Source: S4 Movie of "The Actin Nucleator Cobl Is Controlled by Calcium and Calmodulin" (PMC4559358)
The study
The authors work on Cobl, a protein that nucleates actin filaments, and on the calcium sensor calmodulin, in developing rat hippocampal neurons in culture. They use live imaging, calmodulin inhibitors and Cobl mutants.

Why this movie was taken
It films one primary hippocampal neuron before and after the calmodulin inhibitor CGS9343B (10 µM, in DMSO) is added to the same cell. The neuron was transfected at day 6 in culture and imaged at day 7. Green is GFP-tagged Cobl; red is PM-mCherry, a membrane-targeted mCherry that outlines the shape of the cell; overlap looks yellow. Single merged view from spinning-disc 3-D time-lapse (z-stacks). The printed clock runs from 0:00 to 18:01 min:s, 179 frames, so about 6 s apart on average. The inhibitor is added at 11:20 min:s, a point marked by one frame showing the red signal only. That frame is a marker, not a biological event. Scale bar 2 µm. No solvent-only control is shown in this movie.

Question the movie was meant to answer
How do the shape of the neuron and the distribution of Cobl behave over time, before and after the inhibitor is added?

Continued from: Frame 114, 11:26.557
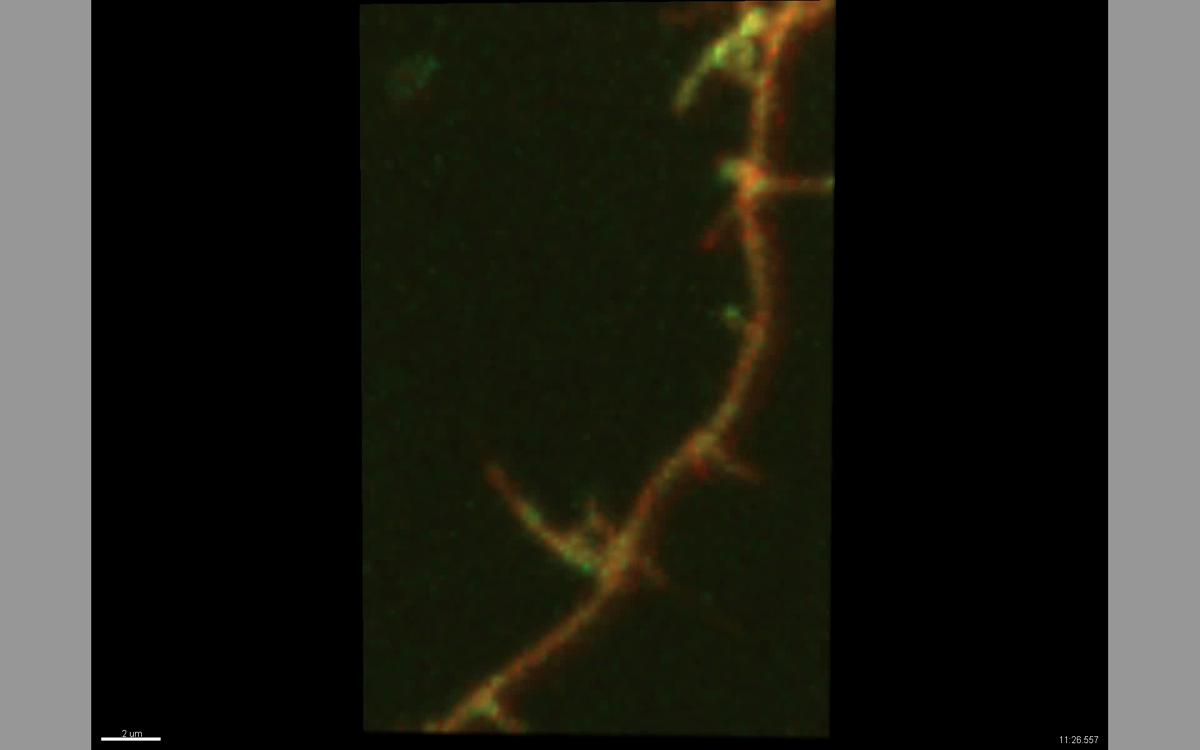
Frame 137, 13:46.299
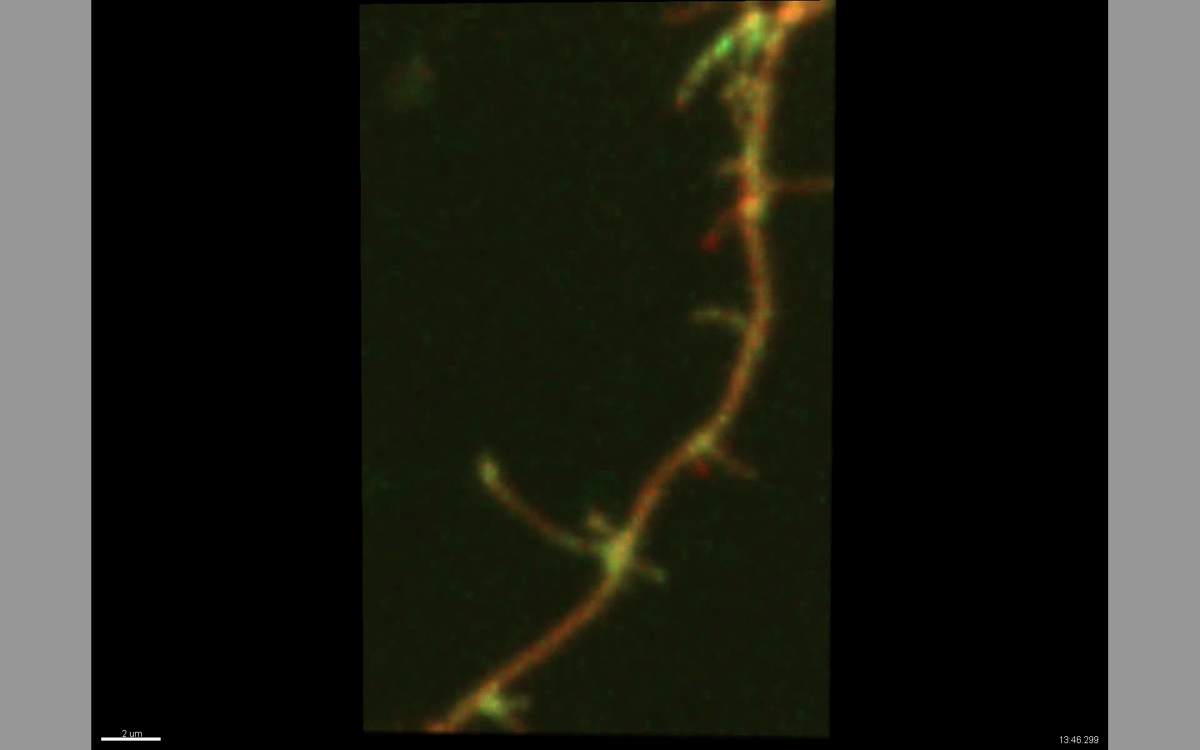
Over the first two and a half minutes after addition, the neuron's remodelling drops well below its baseline, although it does not stop. The membrane area gained plus lost falls from about 2.4 µm² per 30 s early in the recording to about 0.5 µm². The fall is there from about 11:32, so it could reflect fast calmodulin block or the disturbance of adding the drug. The longer lower-node process, which had been swinging between about 5.5 and 8.5 µm, now stays near 5 µm, and its partner does not regrow.

Some growth continues. The Cobl-rich bud on the shaft between the nodes stays short until about 12:33, then lengthens from roughly 1 to 2 µm as its Cobl becomes less concentrated. Existing Cobl or filaments could support this even if calmodulin-dependent recruitment has failed. Finer projections also spread along the shaft near the upper process's base, and the lowest node extends a Cobl-rich one.

Cobl keeps redistributing although the outline is quiet. In the longer lower-node process it shifts outward by 12:15 and forms a tip knob from about 12:57, while its base patch condenses into the node. Transport, new recruitment or cytoplasmic swelling could explain this. Beside the Cobl-poor stub, the Cobl-rich bud thins, and the process opposite stays Cobl-poor.

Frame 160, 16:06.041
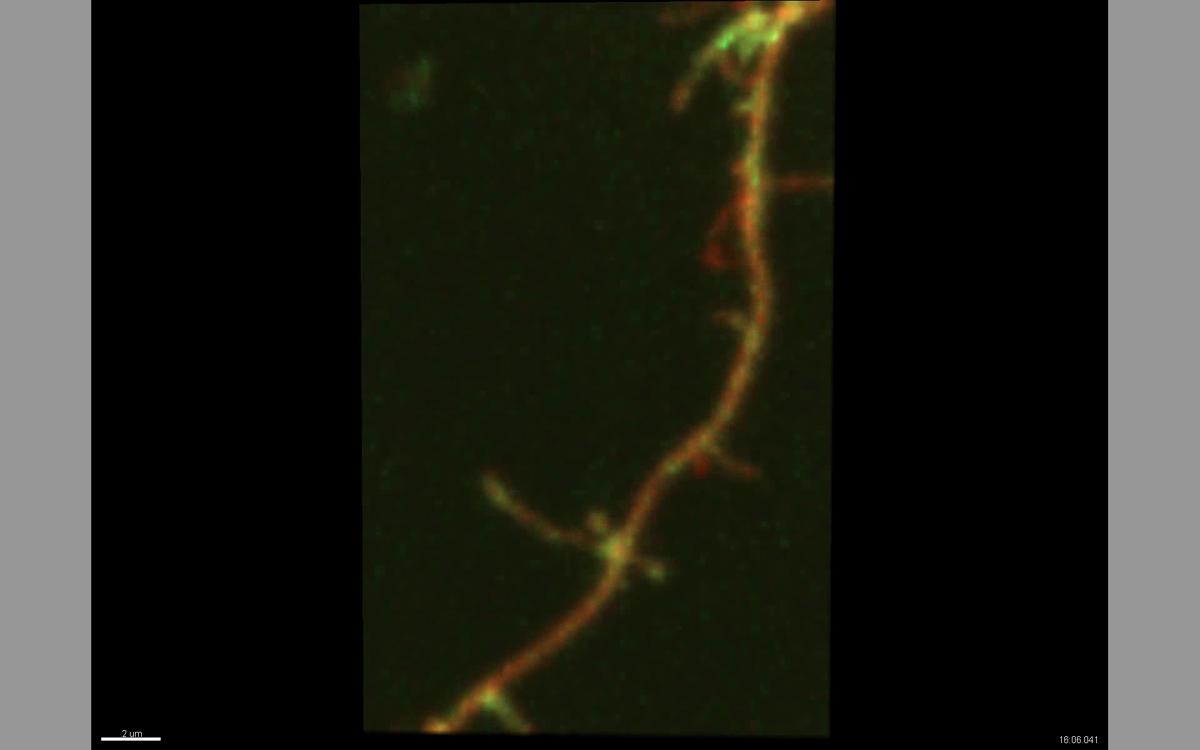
Nearly five minutes into calmodulin block, the neuron is nearly static: it keeps most of its protrusions but starts few new ones, and membrane gained plus lost is about a tenth of the early baseline. The Cobl-rich bud between the nodes shortens gradually from about 2 to 1 µm, despite a brief Cobl patch at its base near 14:10. Fine projections near the upper process's base thin out. At the lower node, the long process shortens by only about 0.5 µm, its Cobl tip knob swelling and then dispersing, while its short partner gains a Cobl knob without lengthening. Reduced calmodulin-dependent Cobl activity could explain this, but actin dynamics are not shown and there is no solvent control.

Remodelling has not stopped: the lowest node replaces its short projections with one Cobl-rich process by about 14:58. The Cobl-poor stub, whose tip had held its place since the start, now moves most: from about 15:35 its tip slides some 0.7 µm along the shaft and a thin PM-mCherry link to the shaft closes a loop by 16:06. Movement without Cobl suggests another actin source or membrane tension. At the middle node the Cobl patch disperses while a smaller one forms on the shaft about 1 µm nearer the lower node by 15:23, so Cobl is redistributed rather than lost.

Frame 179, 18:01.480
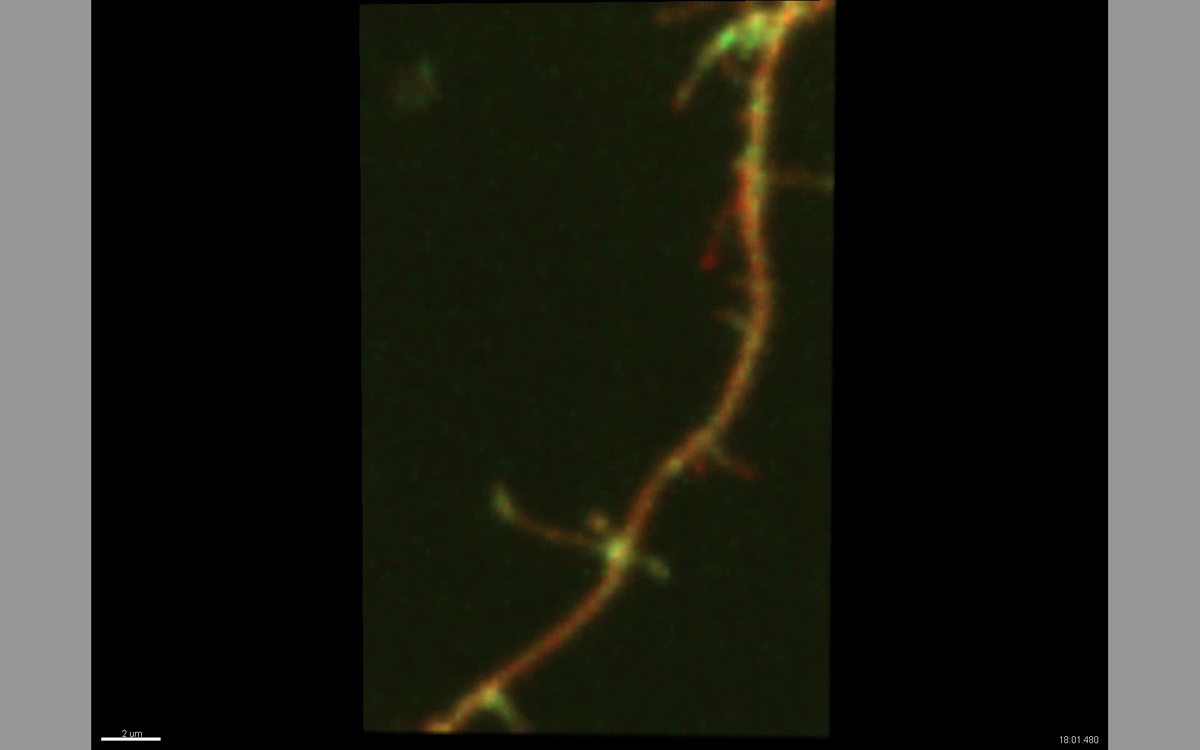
The neuron ends the recording, nearly seven minutes into calmodulin block, with its existing protrusions held in place and no new long process formed. The bud between the nodes stays near 1 µm, the lower-node partner stays a Cobl-knobbed stub, and the upper process keeps its length. Apart from the Cobl-poor stub, membrane turnover is below a tenth of the early baseline. This fits Cobl being less able to start filaments without calmodulin. In a separate study, hippocampal neurons kept in CGS9343B also formed fewer dendritic branch points, probably through several calmodulin targets (PMC12098658). Single-cell variation, DMSO, the addition itself or light damage could also contribute here.

Cobl is not dispersed, but its patches now shift about half as much as before treatment. It remains strong near the upper process's base and condenses at the lower node, so block may leave Cobl at membrane sites but less productive. In the longer lower-node process, Cobl stays near the tip as the outer part kinks by about 17:25 and the process loses about 0.5 µm.

The Cobl-poor stub is the main mover. Its tip slides further along the shaft, the thin link opens by about 17:31, and the tip springs back by over 0.5 µm, leaving a short projection on the shaft. The recoil suggests the link was under tension.

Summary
A developing neuron samples its surroundings with short-lived, actin-based protrusions, while microtubules probably hold the shaft steady. Cobl can nucleate the filaments, and calmodulin could couple that to local calcium. Before treatment (0:00–11:08), the neurite remodels repeatedly at a few nodes. One lower-node process collapses within seconds, between 1:43 and 1:49; on the opposite side a Cobl-positive stub grows from 1 to about 5 µm by 3:50, exceeds 8 µm by 7:47, shortens and regrows. The upper process shortens, then regrows by 6:59, and another process emerges by 8:24. Cobl patches come and go at these nodes, often near bases, sometimes before growth and sometimes after.

CGS9343B is added at 11:20. By 11:26 both lower-node processes are abruptly shorter, but the neurite also shifts, so disturbance from the addition is likely. From about 11:32 the outline is much quieter: membrane gained plus lost falls from about 2.4 to 0.5 µm² per 30 s by 13:46, and lower later. The bud between the nodes still lengthens to about 2 µm by 13:46, then shortens; the lowest node forms one short process; no new long process appears. Cobl remains concentrated at several sites.

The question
Largely answered for this one cell. Before the inhibitor, the neuron repeatedly extends and withdraws protrusions, and Cobl patches shift among recurring nodes (compare 0:00, 6:59 and 11:08). Afterwards, most protrusions hold still (11:38 versus 18:01): remodelling drops about five-fold within the first frames and to about a tenth or less away from the Cobl-poor stub. The arbor becomes static rather than collapsing. Cobl is not dispersed. Its patches keep shifting for two to three minutes, then move about half as much as before; Cobl condenses at the lower node, spreads from the middle node along the shaft, stays strong near the upper process's base, and leaves the process opposite the stub.

This fits calmodulin supporting productive Cobl activity, but does not prove it. There is one cell, no solvent control and no actin marker; the onset coincides with the addition, and the drug affects other calmodulin targets. Filming time alone is less likely: another untreated dendrite from the same study still grows new protrusions after 15 min.

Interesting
1. A PM-mCherry-rich, Cobl-poor stub keeps its tip within about 0.2 µm for some 15 min, then becomes the most active protrusion when Cobl-rich ones have stalled: its tip slides over 1 µm from about 15:35, forms a link to the shaft, and recoils when that opens by 17:31. It may use another actin source or be pulled by membrane tension. The movement is clear; the cause is unknown. Label actin and microtubules, and deplete Cobl.

2. Protrusions recur at the same nodes, especially the lower one, where opposite sides take turns. Local calcium, membrane scaffolds or leftover filaments could give a site memory. I am fairly confident of the recurrence, not the mechanism. Image calcium, actin and Cobl together and test whether calcium events predict the next protrusion.

3. After addition the outline quiets before Cobl does. In the longer lower-node process, Cobl moves from mainly basal at 11:08 to a tip knob from about 12:57, and remains near the tip at 18:01 without elongation. Calmodulin block might leave Cobl bound but less productive. Confidence is low, since another process had Cobl at its tip at 0:00. Compare many cells with solvent controls, using FRAP and a cytosolic reference.

